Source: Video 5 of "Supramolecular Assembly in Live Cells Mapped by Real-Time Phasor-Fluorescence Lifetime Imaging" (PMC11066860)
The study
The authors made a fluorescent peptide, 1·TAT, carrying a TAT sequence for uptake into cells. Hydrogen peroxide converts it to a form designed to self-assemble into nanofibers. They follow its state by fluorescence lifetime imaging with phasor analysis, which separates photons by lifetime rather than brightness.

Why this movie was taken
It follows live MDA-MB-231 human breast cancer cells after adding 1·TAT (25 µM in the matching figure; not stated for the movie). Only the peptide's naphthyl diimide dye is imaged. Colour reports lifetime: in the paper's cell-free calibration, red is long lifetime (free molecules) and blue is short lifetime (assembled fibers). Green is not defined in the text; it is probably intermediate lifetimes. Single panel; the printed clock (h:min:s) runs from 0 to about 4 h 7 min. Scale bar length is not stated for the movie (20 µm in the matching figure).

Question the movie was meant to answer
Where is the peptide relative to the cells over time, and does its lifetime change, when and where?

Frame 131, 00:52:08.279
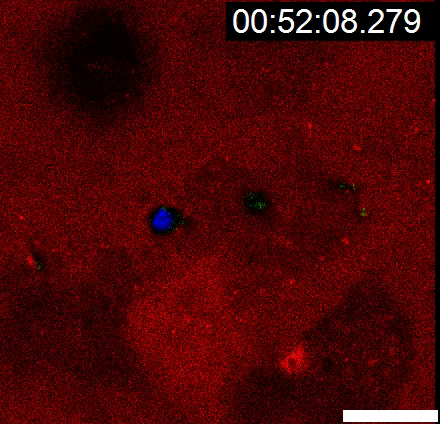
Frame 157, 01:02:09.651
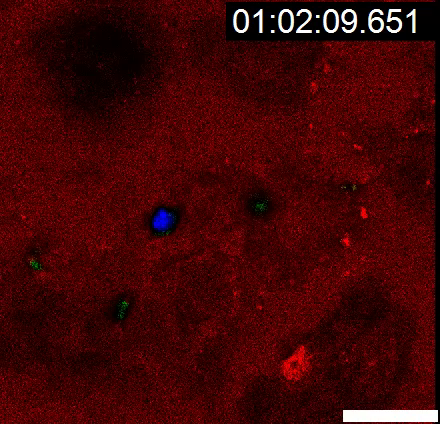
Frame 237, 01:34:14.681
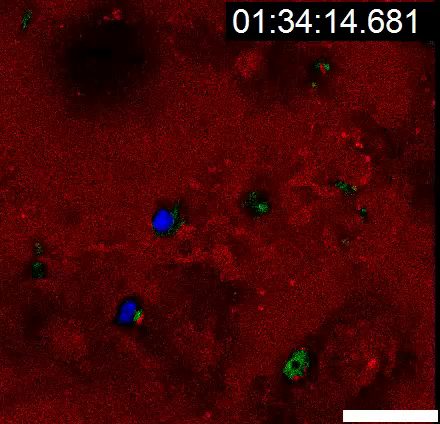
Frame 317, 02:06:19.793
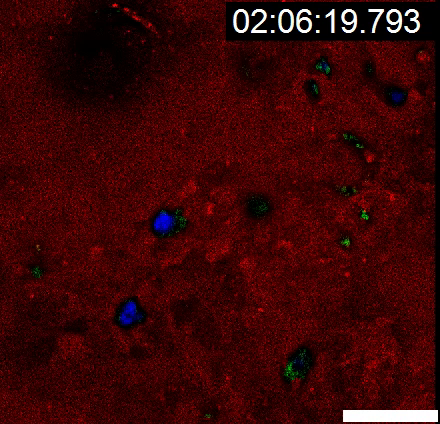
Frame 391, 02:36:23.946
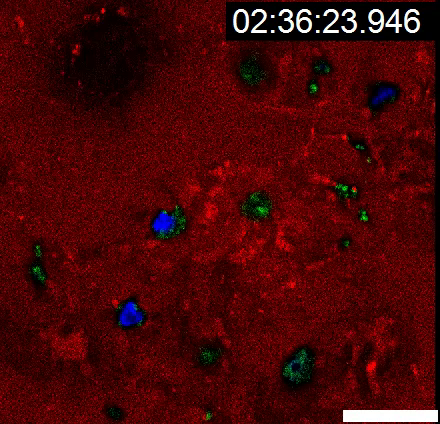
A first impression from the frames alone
Nuclei of permeable cells settle at intermediate lifetime and rarely reach the short class. Seen: nuclear deposits become intermediate and mostly remain so for up to about three hours, while two clumps outside the nuclei become strongly short-lived. Earlier notes, using matched intensity, report rising dye in the nuclei. Inference: this may be a separate end state rather than slow progress along one assembly path. DNA or RNA binding is a good candidate, since TAT is cationic and naphthalene diimides are known to bind nucleic acids. A stable mixture of free and assembled peptide is the main alternative. It matters because a nuclear shift could be misread as fibers.

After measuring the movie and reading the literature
Dying cells' nuclei show mid-lifetime peptide dye
In all five leaky-cell nuclei that could be identified, peptide dye built up with a lifetime between free and assembled peptide, but several deposits outside nuclei look the same and most nuclei in the paper's own four-hour image contain short-lifetime dye, so a separate nuclear state is not shown.

The tests that would decide this finding, phasor clouds for each nucleus and nucleic-acid controls, cannot be run on an RGB movie. What can be said is narrower.

In one field, dye accumulates in five of five nuclei that bright field identifies (Video 2, registered). Each gains green, intermediate-lifetime pixels and none shows blue in any time bin. Only the flat nucleus becomes extensively green, 25% of its area; the others end at 3-13%. The start is staggered, about 1 h for the flat nucleus and 2.5 to 3.5 h for the rest, and all still rise at the end, so no plateau is shown. Two clumps outside nuclei end 53% and 75% blue, so the short class is detectable. Nuclear dye intensity rises over the same hours; an unpermeabilised round cell stays at zero.

Two parts of the first reading need correction. The conspicuous green object in the lower-right cell is a granular clump beside the nucleus, which the authors arrow as a cluster. And intermediate lifetime is not peculiar to nuclei: two rim deposits and the far-left clump have the same late blue share, and the lower-right clump stays mostly green for over two hours.

The source paper pictures the main observation. Figure S54 shows stained nuclei in the 1.9 ns 'assembly intermediates' channel at 30 min, with strongly blue clumps elsewhere. In Figure 3A at 4 h, about seven of nine whole nuclei contain blue as well as green, by eye, so nuclei can reach the short class, under that figure's windows. The text read does not discuss nuclear dye.

I favour a mixed population of longer- and shorter-lifetime dye, but several results go against a simple mixture. The pooled phasor ridge in Figure 4 bows off the red-blue line by eye. The medium looks too dim to account for the shift. At matched display intensity nuclei carry less blue than pooled extranuclear objects, and the brightest nucleus-like deposits in Video 6 still lack blue. A late fall in blue share in the left clump, 0.93 to 0.66, also does not fit one-way assembly. Against a nucleic-acid state stand the extranuclear matches, Figure 3A and the lysate control, which stays at 2.9 ns but may lack intact chromatin. A related dye binds nucleolar nucleic acids, so the caution is reasonable. The cause remains untested.

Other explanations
1. DNA- or RNA-bound dye as a separate state (about 25%). For: nuclei fill with granular dye; points (a), (c) and (d) against mixing; a related core-extended NDI localises to nucleoli and binds G-quadruplexes (PMC5471928); the lysate control may lack intact chromatin (inference). Against: same class in 3 small extranuclear deposits and mostly in one clump; blue in about 7 of 9 nuclei in Figure 3A; 1·TAT stays at 2.9 ns in lysate. Untested directly.

2. Slow progress along the assembly path: not separable from the mixed reading here. For: nuclear green and dye still rise at 4 h; Figure 3A blue. Against: 0 of 5 nuclei reach blue by 4 h; the left blue clump even moves the other way late, blue share 0.93 to 0.66, which one-way assembly does not predict.

3. Windowing or rendering alone (about 15%): windows differ between Figures 3A and 4 and colour gains are unknown. Against: nuclei and blue clumps are separated in the same frames under the same windows. Drift is unlikely, since deposits stay on matching bright-field structures for hours; a focus contribution is not excluded.

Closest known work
Nearest, opened: PMC11066860 (source). Figure S54 already pictures stained nuclei in the 1.9 ns class and clumps in the short class. Left as new: only the staggered timing in five identified nuclei, the match to extranuclear deposits, and the untested question of nucleic-acid binding.
PMC5471928 (opened, passages): core-extended NDI localises to nucleoli, binds G-quadruplexes, lights up as monomer; different molecule, no TAT, no assembly; passages read report no lifetimes.
Search abstracts only, not opened: PMC8508963 and PMC6384834 (NDI binding to G-quadruplex DNA); PMC7794231 (FLIM of another dye reports nuclear G-quadruplexes); PMC6109075 (arginine-rich peptides in nucleoli); PMC13651706 (mixing within FLIM pixels gives false intermediate lifetimes).

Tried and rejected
Matched intensity as proof of a nuclear state: nuclei have less blue than pooled extranuclear objects, but the pool includes rims of blue clumps, while individual rim deposits match nuclei; kept as evidence against mixing, not as proof. Medium dilution as the full explanation: not accepted. Lower-right green ring as a nucleus: rejected by bright field. 3·TAT as negative control: rejected, different dye. Video 6 as independent replicate: rejected, same experiment, no bright field. Video 4 was decoded but not examined; its caption concerns electron tomography. Per-pixel phasor coordinates: not recoverable from RGB.

